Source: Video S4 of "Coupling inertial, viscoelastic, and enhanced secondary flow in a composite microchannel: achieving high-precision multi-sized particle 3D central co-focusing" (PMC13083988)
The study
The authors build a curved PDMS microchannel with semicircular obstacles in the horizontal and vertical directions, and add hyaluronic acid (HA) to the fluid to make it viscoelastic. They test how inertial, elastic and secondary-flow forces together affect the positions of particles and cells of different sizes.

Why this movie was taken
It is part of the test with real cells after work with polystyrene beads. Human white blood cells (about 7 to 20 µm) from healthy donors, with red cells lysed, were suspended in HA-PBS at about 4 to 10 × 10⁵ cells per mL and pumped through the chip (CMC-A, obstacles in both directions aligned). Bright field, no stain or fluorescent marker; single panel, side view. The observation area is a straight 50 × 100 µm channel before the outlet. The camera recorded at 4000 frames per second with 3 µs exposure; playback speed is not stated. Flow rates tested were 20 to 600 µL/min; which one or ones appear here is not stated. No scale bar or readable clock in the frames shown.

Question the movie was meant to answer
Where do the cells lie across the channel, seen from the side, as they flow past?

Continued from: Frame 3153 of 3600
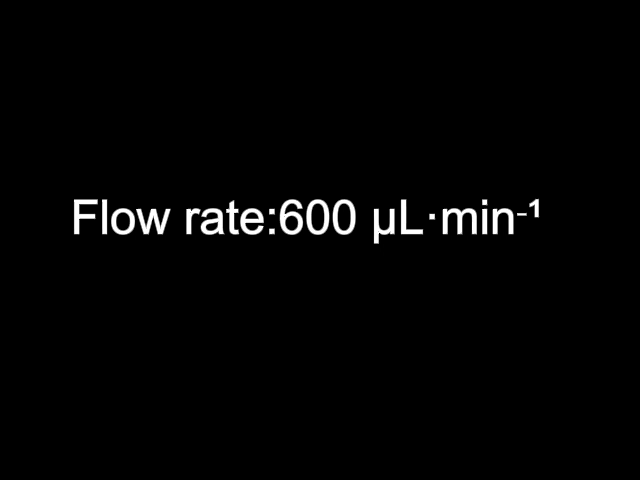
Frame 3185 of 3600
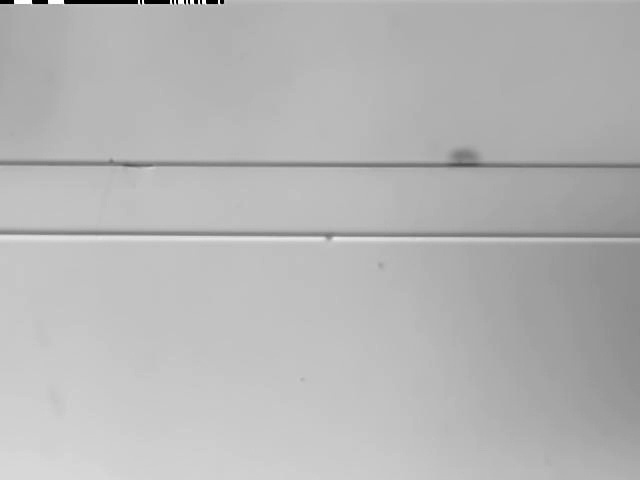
The 600 µL/min flow is now in view, but no leukocyte can be made out with confidence between the walls, so whether cells stay centred at the highest rate is still unanswered. At most, a very faint smudge lies near mid-height, too close to the background texture to count as a cell. Nothing leukocyte-like has newly lodged along either wall; the marks there match the fixed ones seen earlier.

Faster pumping does not change the average number of cells per view, but cells near the centreline outrun the mean flow by up to about twofold, which would thin a centred band to roughly one to two per view. Blank views should then be a minority unless blur hides small, low-contrast cells or the suspension has thinned. At 500 µL/min most views were already blank, so one more says little about where the cells lie.

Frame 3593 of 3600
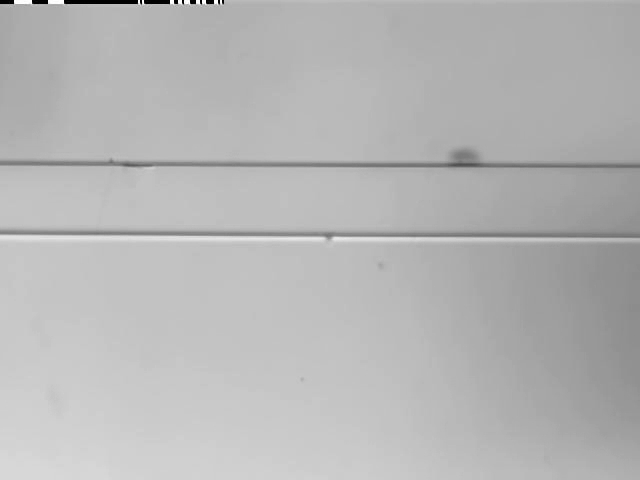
At 600 µL/min, the leukocytes travel mostly away from mid-height. Of about 24 readable sightings, only four lie within a tenth of the wall spacing of the midline; half lie between a tenth and a sixth away, and the others reach further toward the walls. Three-quarters are below the midline, including the smudge at frame 3253, the faint streak near frame 3525 and the larger, dark cells at frames 3409, 3481 and 3529. At frame 3283 a dark body runs right along the lower wall, and by the next sampled view it is gone, so it was passing rather than lodged. The final view shows no clear cell.

The central band therefore holds at 20–100 µL/min, widens at 200 and 300, and is lost from 400 upward. The emptied centre suggests that inertial lift, perhaps with an elastic force that shear-thinning has weakened or reversed, now outweighs centring; in other shear-thinning solutions fast flow pushes particles off centre in this way [PMC9781382]. Upstream mixing could add to the scatter, and the lean to one side might reflect secondary flow or settling. Blur may still hide some centred cells, but the clear, dark cells were equally readable at any height, so the outward shift is probably real.

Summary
Human white blood cells in hyaluronic acid-thickened saline are pushed across the stream by the polymer's elastic stress, inertial lift and wall repulsion, after upstream curves and obstacles have stirred them. This straight section shows where they settled. At 20 µL/min (frames 61–475) they passed in a mid-height band, with nearly nine in ten sightings within a tenth of the wall spacing of the midline and no visible drift as cells crossed the view. The band persisted at 50 µL/min (frames 511–895), slightly above the midline, and at 100 µL/min (frames 937–1345), with about eight in ten that close. Large, dark cells were then the most tightly centred. The band widened at 200 µL/min (frames 1387–1795, two-thirds within a tenth) and 300 µL/min (frames 1837–2245, half). From 400 µL/min upward (frames 2287–3595) it was lost: a quarter, a third and a sixth of sightings lay within a tenth at 400, 500 and 600 µL/min. Elastic centring probably dominates at low rates, and inertia, with shear-thinning or mixing, at high ones. No cell lodged on a wall; one slid along the lower wall at frame 3283.

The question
The movie answers it: in side view, leukocytes lie around mid-height at 20–100 µL/min and spread progressively outward at higher rates. Frames 65, 193 and 473 show the band at 20 µL/min, 769 at 50 and 1345 at 100; frames 1657 and 1725 show off-centre cells at 200, and 1999 and 2083 at 300. Frames 2461, 2545 and 2767 show off-centre cells at 400–500 µL/min, and 3409, 3481 and 3529 at 600. High-rate counts are small (about 16–25 sightings per rate) and blur could hide some centred cells. Depth is not seen directly, but the similar speed of most cells at 20 µL/min suggests that they are centred in depth too, and the companion top view also appears to broaden at high rates. The cause is inferred, since no run without hyaluronic acid appears.

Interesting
Two-lobed bodies passed near mid-height at frames 229 and 1385. The first kept its lobes and moved at the speed of centred cells, so two leukocytes stuck together is likely; confidence is moderate for it and low for the second. Such pairs would focus as one larger particle and confuse size sorting. A nuclear dye, with imaging before and after the chip, would test this.

Cells looked longer along the flow as the rate rose, from round at 20–50 µL/min to about one and a half times longer than high at 500–600. Shear may be stretching soft leukocytes, whose stiffness varies with type and activation. Confidence is low, because blur grows with speed too. Shorter exposures, with rigid beads and chemically fixed cells as controls, would separate the two.

Readable cells look scarce above 300 µL/min, but much of that probably comes from how the movie was assembled. Up to 300 µL/min the embedded frame counter jumps irregularly and almost every moment contains a cell, so moments were chosen; from 400 µL/min the clips run continuously for about 65–70 ms. Real losses through settling or shear damage cannot be judged from this. Uncut recordings, outlet counts and viability staining at each rate would do so.

